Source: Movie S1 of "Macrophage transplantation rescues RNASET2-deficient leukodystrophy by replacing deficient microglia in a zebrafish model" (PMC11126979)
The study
The authors inject macrophages from adult zebrafish whole kidney marrow into embryos, as a possible way to replace microglia, and test this in healthy fish and in rnaset2 mutants, a model of a leukodystrophy.

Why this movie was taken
It is a timelapse following donor cells inside the brain of a living 5 days postfertilization (dpf) host. Donor cells come from Tg(fms:GFP) adults, whose macrophages carry GFP, and were sorted by GFP; the methods say sorted cells were also labelled with the dye CFSE. They were injected into the circulation at 2 dpf. The host's own embryonic microglia were depleted by CRISPR/Cas9 targeting of irf8. Green marks transplant-derived cells. Hosts in this experiment generally carry mpeg1:mCherryCAAX, but no red is visible in the first and last frames. The text cites the movie in its section on wild-type hosts; the caption gives no host genotype. Single panel, 60 frames; no clock or scale bar is visible, and frame interval, total duration and exact brain region are not given.

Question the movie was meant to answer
How do individual transplanted cells behave over time in the host brain?

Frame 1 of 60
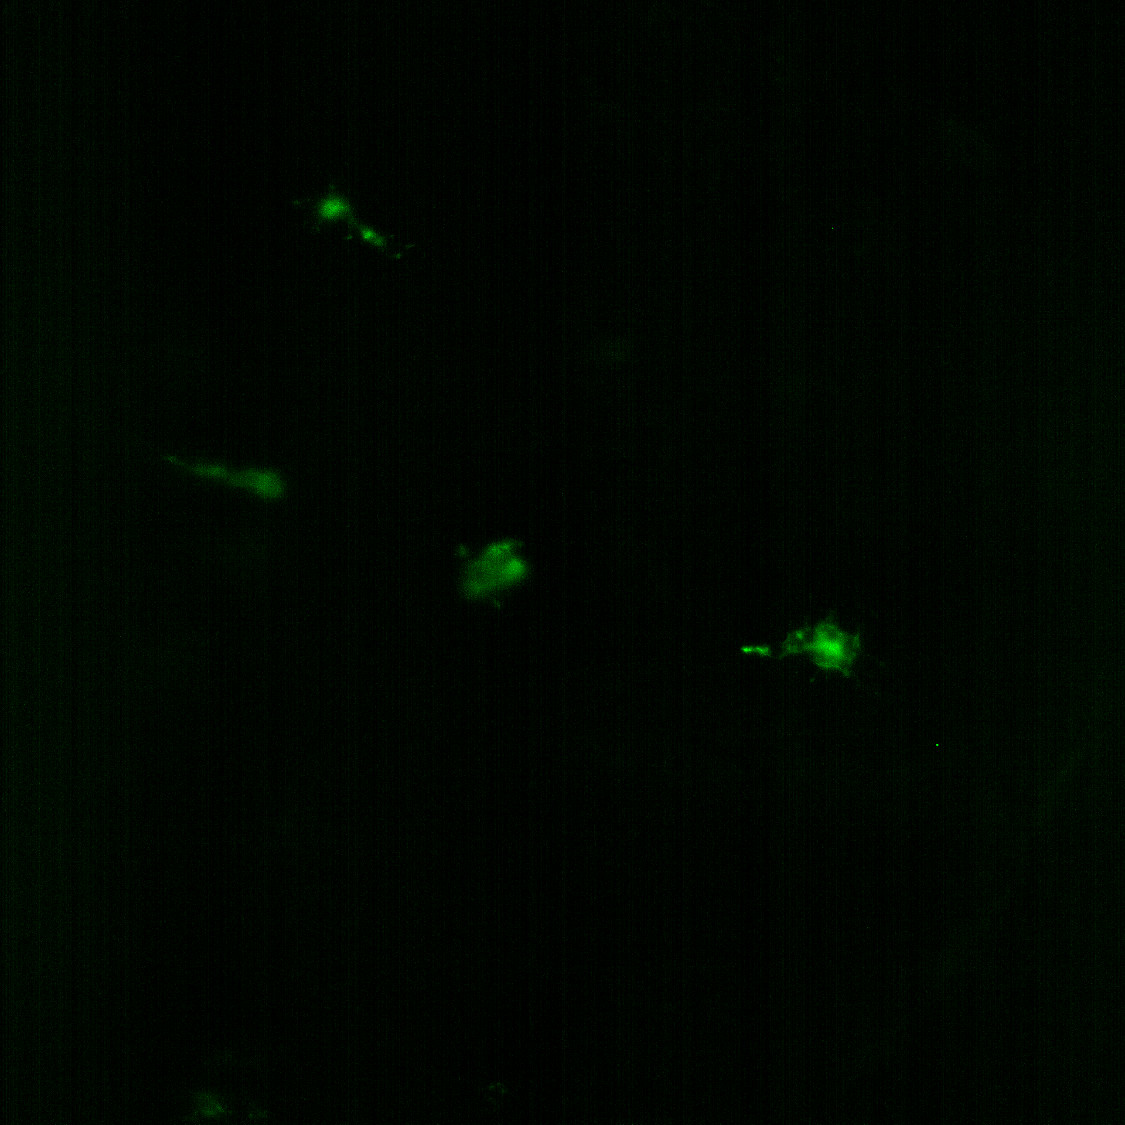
Donor macrophages from adult kidney marrow, the zebrafish counterpart of bone marrow, are sitting in a 5 dpf brain whose own microglia have been depleted, three days after they entered the circulation. In normal larvae, embryonic macrophages invade the brain, guided by Csf1r signalling and dying neurons, then become microglia that probe the tissue with motile processes and engulf debris. Loss of irf8 blocks the formation of these embryonic cells and should leave the niche open. The movie asks whether adult-derived cells behave like microglia there: do they stay, migrate, survey or engulf?

Four well-resolved donor cells lie apart from one another, and they differ in shape. One has a broad body fringed with fine protrusions and a longer process ending in a bright segment; another has a small body with a beaded process. These look like branching, probing cells. A third is drawn out with a tapering tail, perhaps migrating or squeezed along a vessel or tissue boundary, and a fourth is compact with short, blunt protrusions, though both look softer, probably from defocus. One frame cannot show motility. The signal marks donor origin, but because CFSE may contribute, it does not prove that the fms promoter is still active, nor that the cells have acquired microglial identity.

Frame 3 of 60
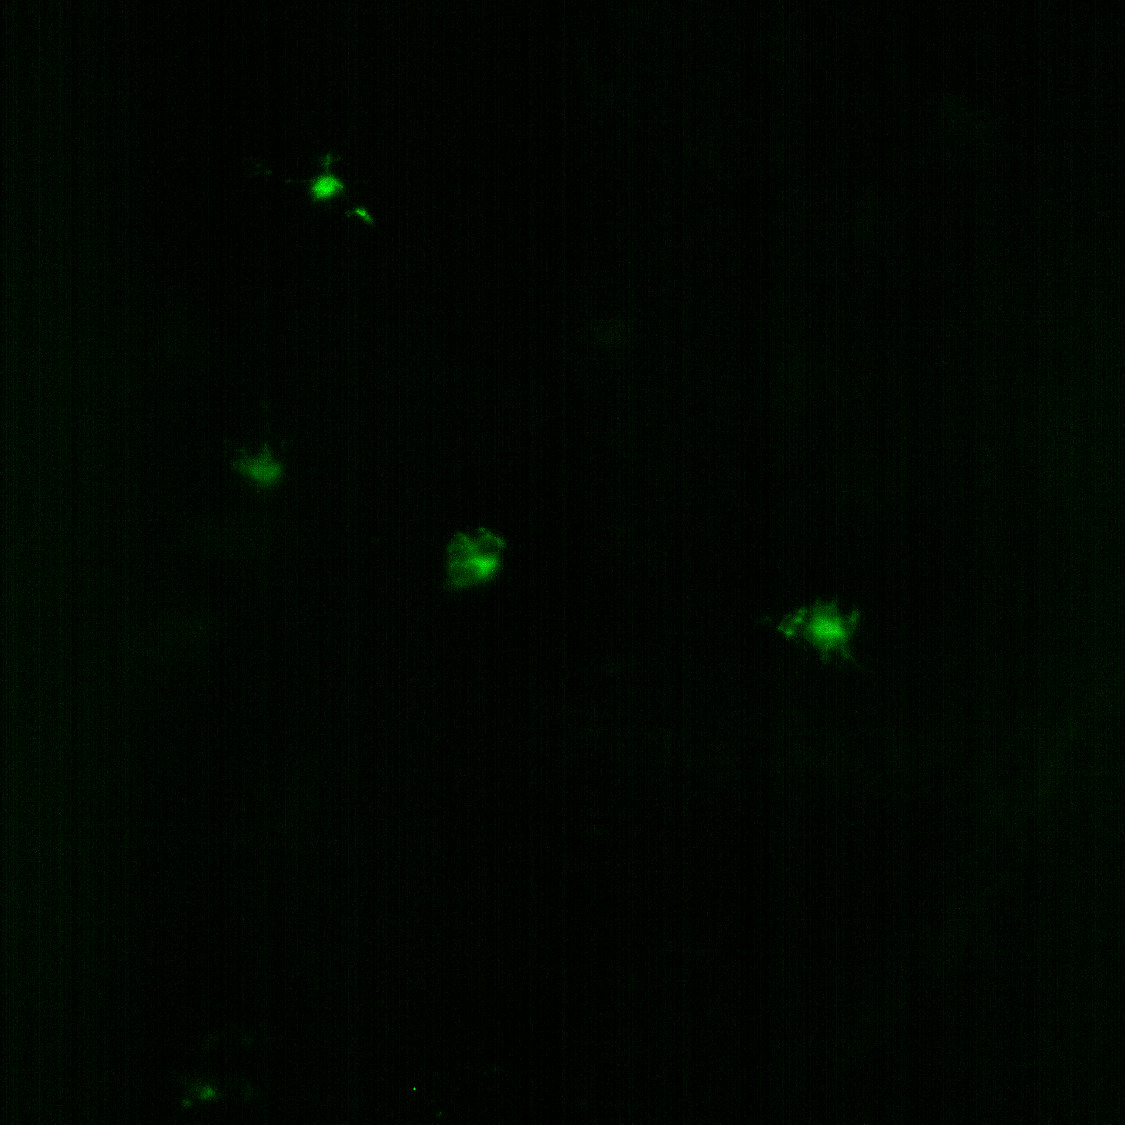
The donor cells are reshaping their processes while their bodies mostly hold position, which looks more like local surveying than travel. The whole group shifts slightly together, as expected from tissue or sample drift. Against that shared shift, only the compact cell seems displaced, and its change of outline may explain part of this.

The tapering cell draws its tail back over two successive frames, leaving a short body with small projections. Because the body did not advance, this weakens my earlier idea that it was migrating. The fringed cell likewise loses its long process but keeps its fine protrusions, while the upper cell puts out a new branch on another side and keeps its bright segment. Such turnover probably reflects local actin assembly at growing tips and actomyosin contraction in retracting ones, although processes could also tilt out of focus.

The compact cell now shows darker areas bounded by brighter rims, possibly phagocytic vacuoles or just surface folds; no uptake is visible.

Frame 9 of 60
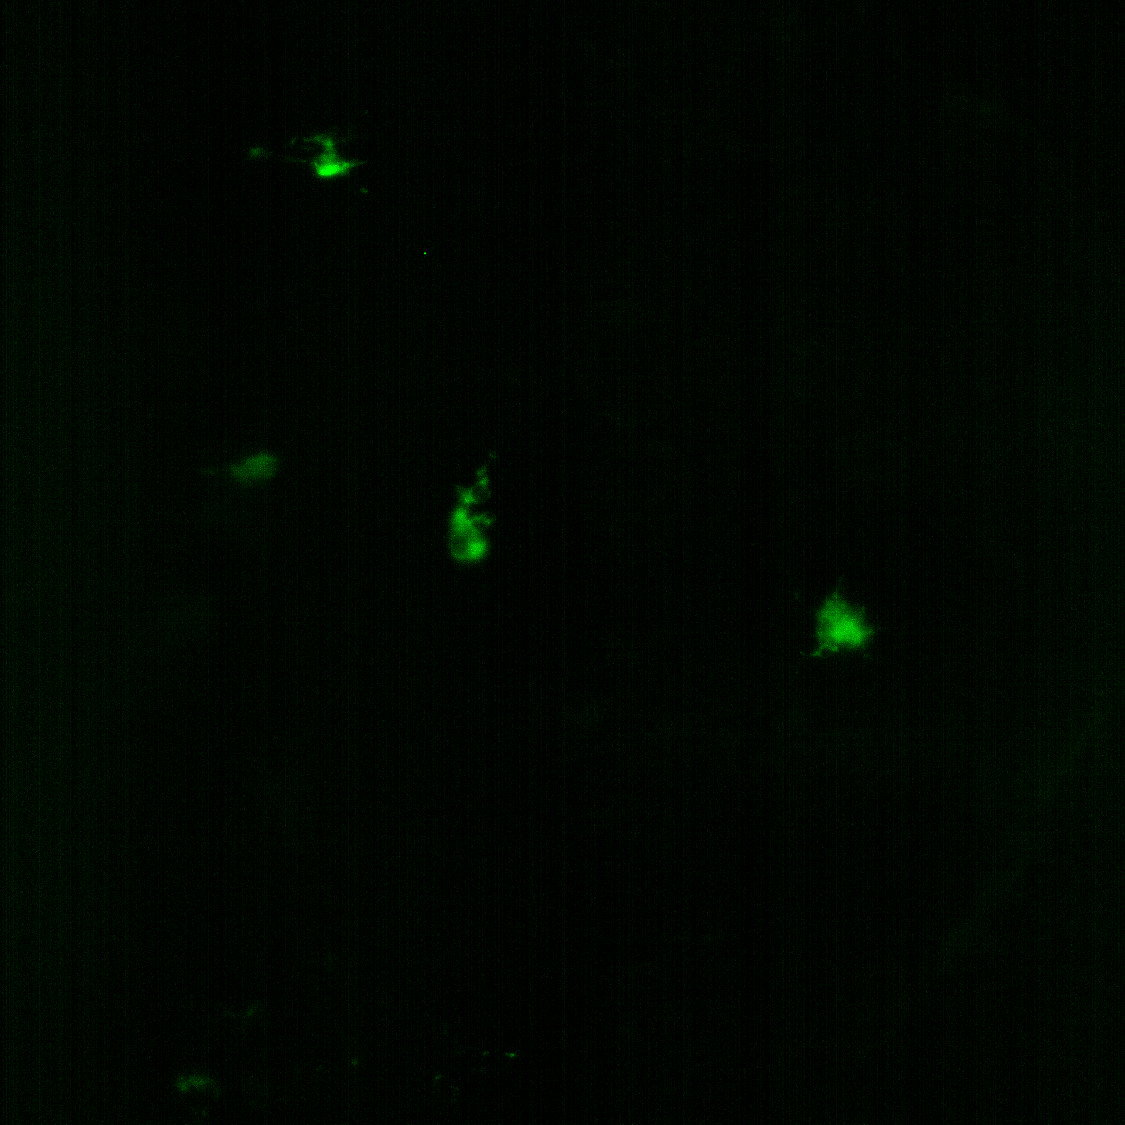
The donor cells keep redirecting their processes from near-stationary bodies, and the compact cell now reaches out much further than before. It stayed rounded through frame 8, sending out only short processes such as a side arm that appeared in frame 5 and was gone by frame 6. Within the next interval it narrowed and extended a knobbly, branched process about two body widths long, while its rear stayed near its old position. This suggests polarised actin-driven protrusion, with cytoplasm drawn into the arm. It could be probing or the first step of migration, and the cue is unknown. A dark, rimmed space in the body again resembles a vacuole, but the interior changed too much in between to follow one compartment.

The fringed cell has withdrawn its beaded side process and rounded up, its body shifting slightly away from that side. The upper cell has largely lost its bright segment while branching on the opposite side. Arms thus turn over independently in each cell, supporting local surveying.

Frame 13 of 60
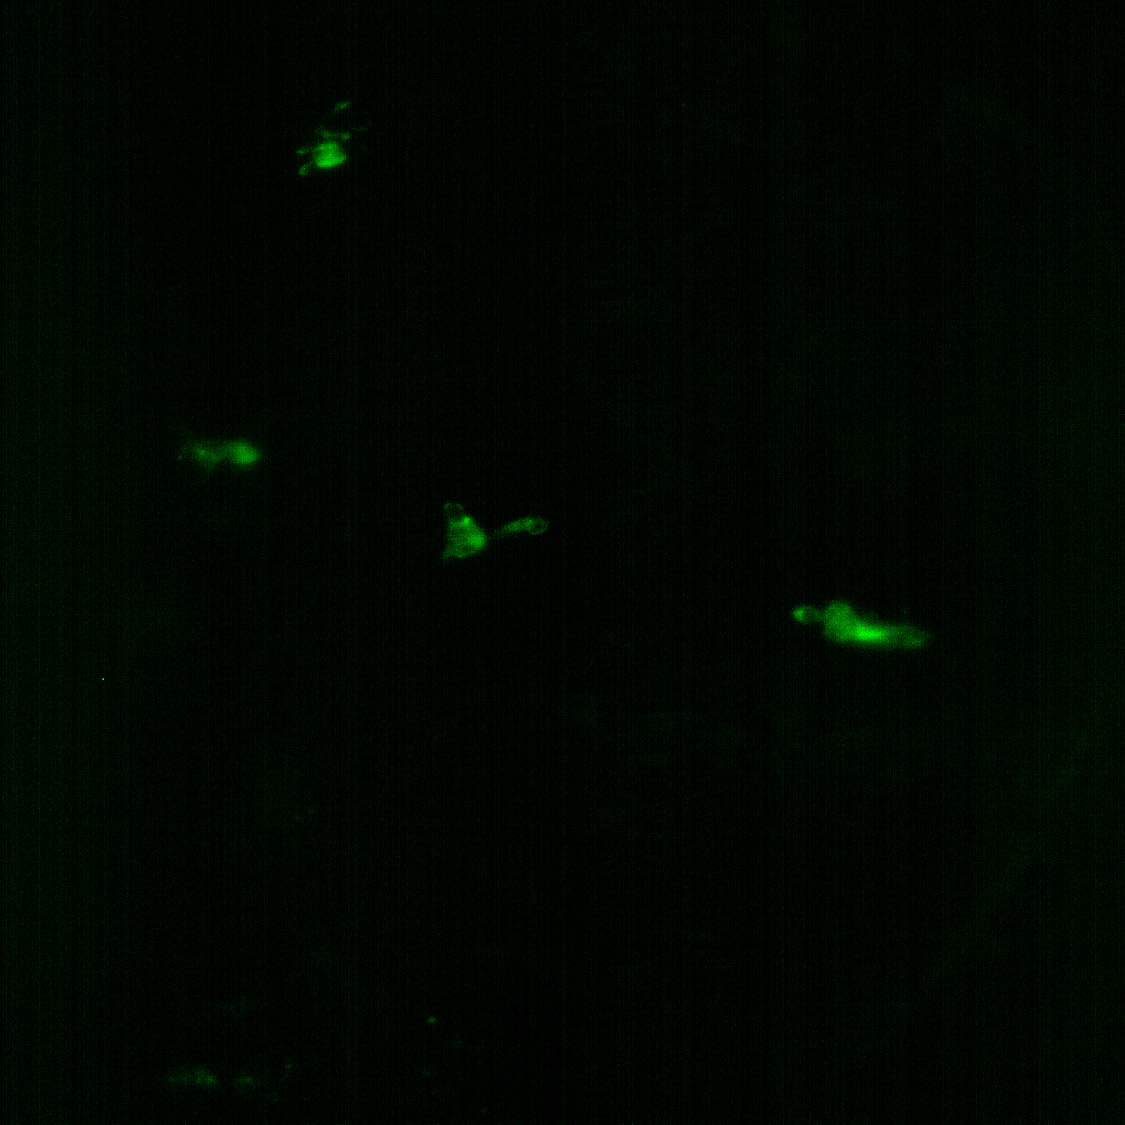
The compact cell's long arm proved to be a probe: the cell drew it back over frames 10 to 12 without its body following, so my suggestion of a first migratory step now looks wrong. By frame 13 it has sent a new process from another flank, ending in a bright-rimmed loop. The loop could be a phagocytic cup or a curled ruffle, but no cargo is visible.

The fringed cell polarises more strongly. A small projection appears in frame 11, sharpens in frame 12, then becomes a thick lobe by frame 13, while a knob-tipped process emerges opposite. Much of the bright cytoplasm now lies in the lobe, probably driven in by actin-based protrusion and rear contraction. Its original body is still in place, so migration remains unproven.

The tapering cell also lengthens in this last interval. A shared cue is conceivable, but so is coincidence. The upper cell rebuilds branches in other directions instead, which argues against motion blur.

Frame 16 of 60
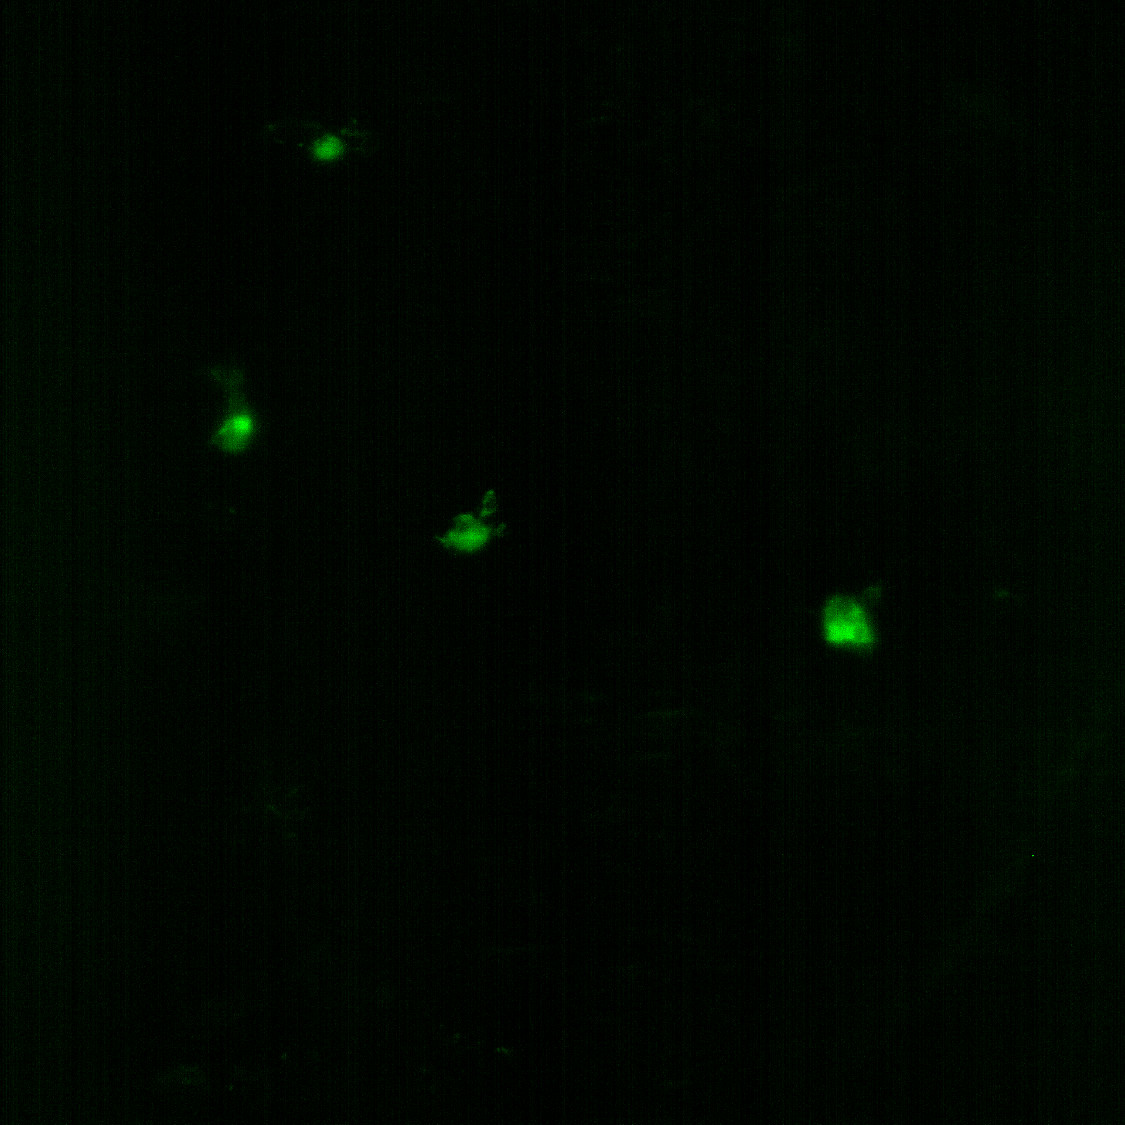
The donor cells pull their large extensions back into bodies that have barely moved, so even the most polarised one was probing rather than leaving. The fringed cell loses both its thick lobe and its opposite knob by frame 14, then becomes broad and blocky where its body already was, with only a faint new process by frame 16. Such fast recovery probably reflects actomyosin contraction driving cytoplasm back into the body.

The compact cell's looped arm becomes a thick, tapering process in frame 14, then shortens and gives way to smaller looped protrusions. No cargo comes in with it, which favours ruffling over a phagocytic cup. A dark, rimmed space in its body in frames 14 and 15 still could be a vacuole.

The tapering cell stays elongated until frame 15, then rounds up and extends a faint process roughly perpendicular to its old axis. This different timing weakens the shared-cue idea, and the turn makes my early suggestion of confinement along a vessel less likely.

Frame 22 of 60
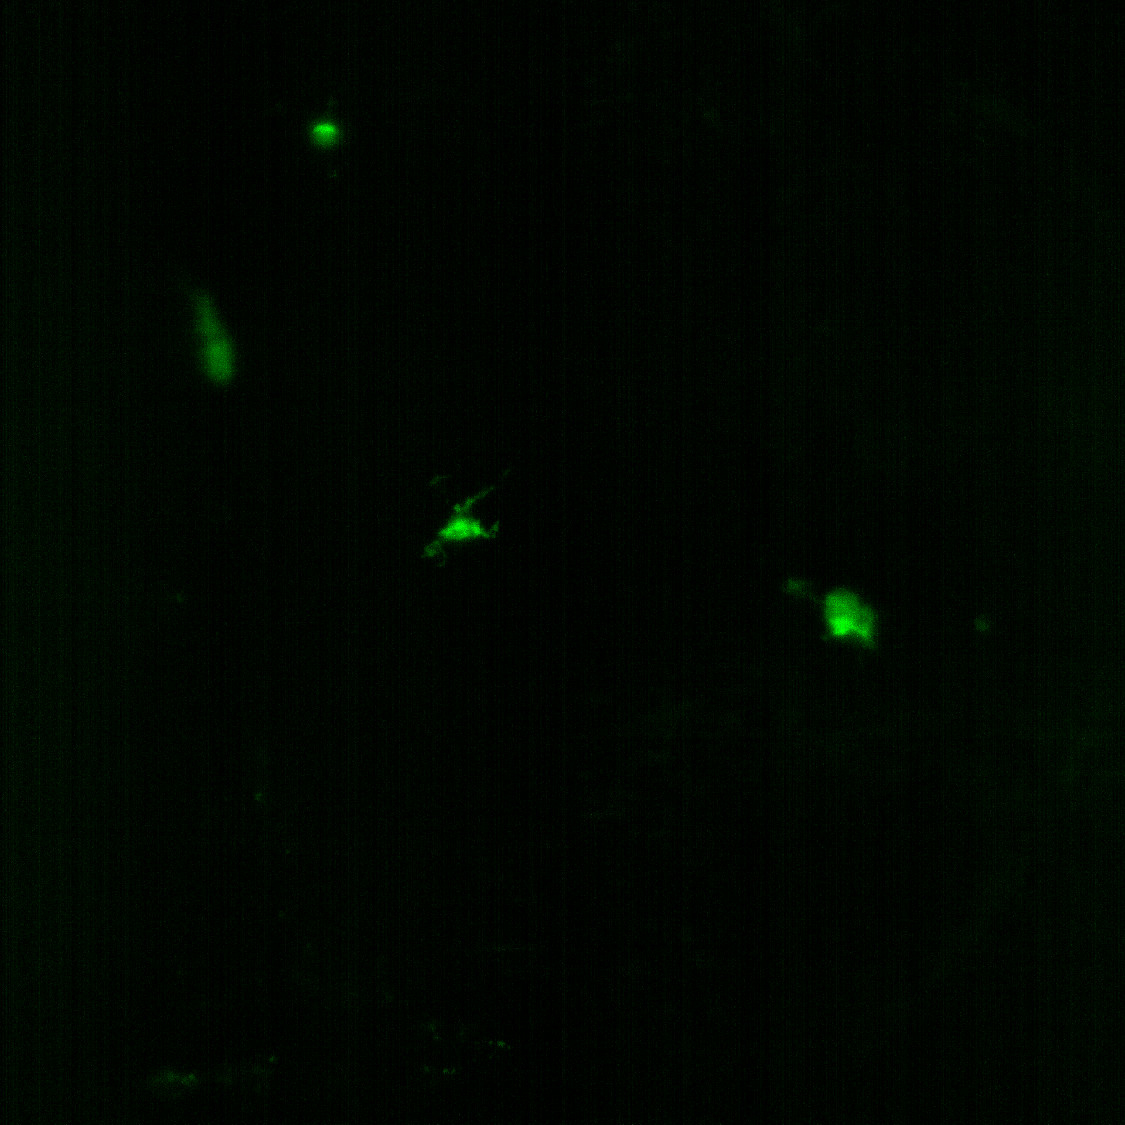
The tapering cell now moves its whole body, so my local-surveying reading no longer covers all the donor cells. Its faint process from frame 16 became the leading end: it filled with cytoplasm by frame 17, while a bright rear stayed nearly fixed through frame 21. Then the rear let go, and by frame 22 the cell had advanced more than a body width along that axis, far beyond the small shift its neighbours show. A slow reach followed by fast rear release suggests adhesion at the back, then actomyosin contraction. The cue is unknown, and its softer outline suggests it may also have changed depth.

The compact cell stays put but becomes the most branched. It rounds up in frames 17 and 18, then sends out several thin arms, the longest in frame 21. The fringed cell keeps extending and withdrawing knobbed processes. The upper cell gradually loses its visible branches and rounds up, although some may have left focus.

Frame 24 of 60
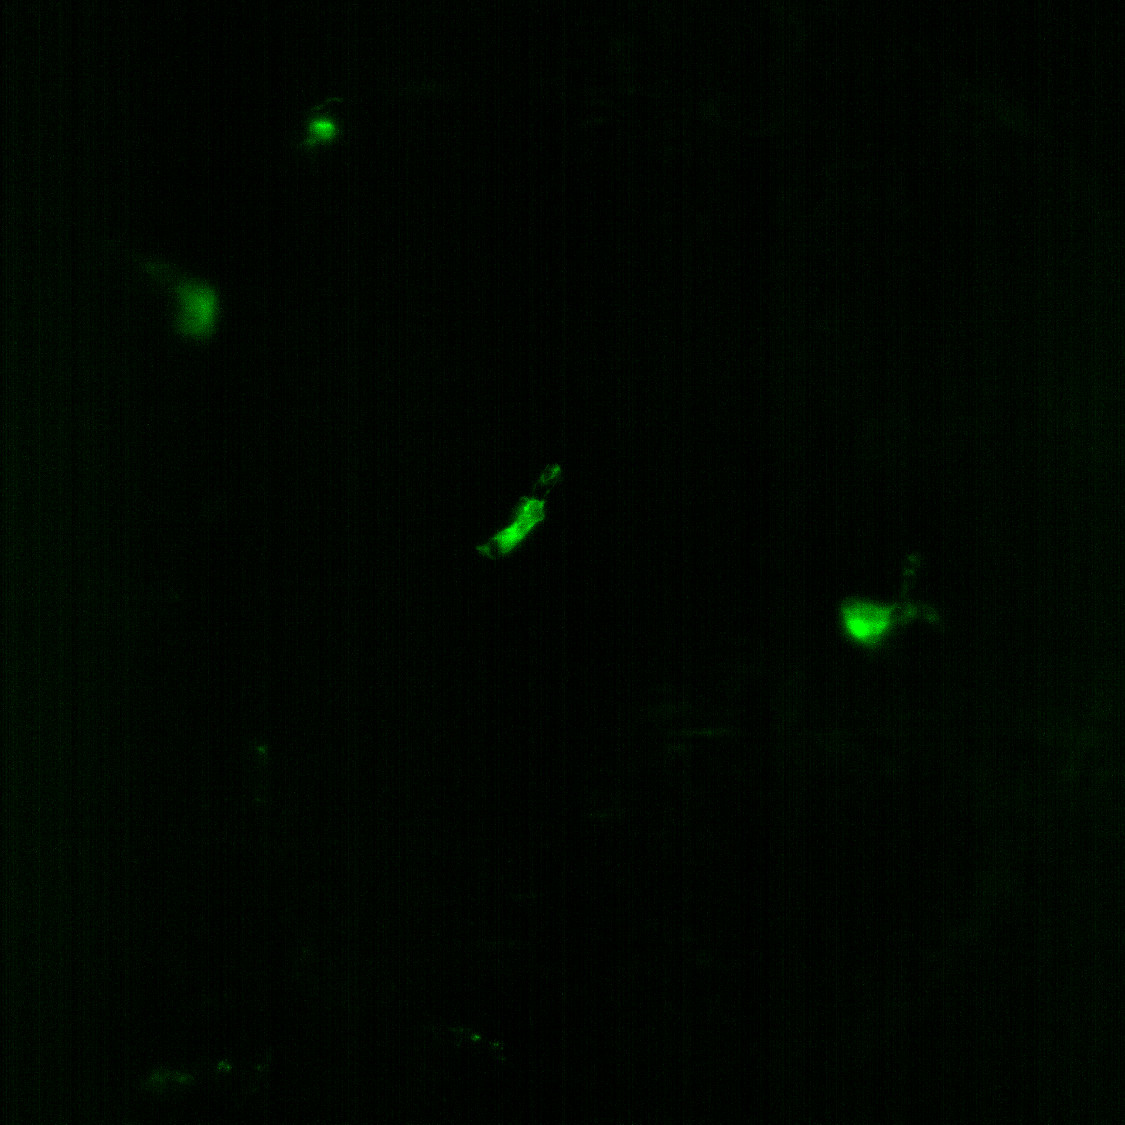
The compact cell now shifts its whole body, so my note that it stays put no longer holds and at least two donor cells have moved. In frame 23 it withdraws most of its thin arms and pulls into a two-lobed shape: a bright knob remains at the old body site, the second lobe lies beside it, and a branched process points away. By frame 24 the knob is gone and the cell is an elongated body lying roughly along that process, about a body width from its old site. Cytoplasm probably flowed into the process as the rear contracted and detached. Dark, rimmed spaces at both ends could be vacuoles or folded membrane, with no uptake seen.

The fringed cell loses its beaded process by frame 23, then extends a forked one opposite, its body edging that way. The tapering cell shortens and probes sideways, suggesting a pause or turn. The upper cell shows fine processes again, so its rounding was temporary or partly focal.

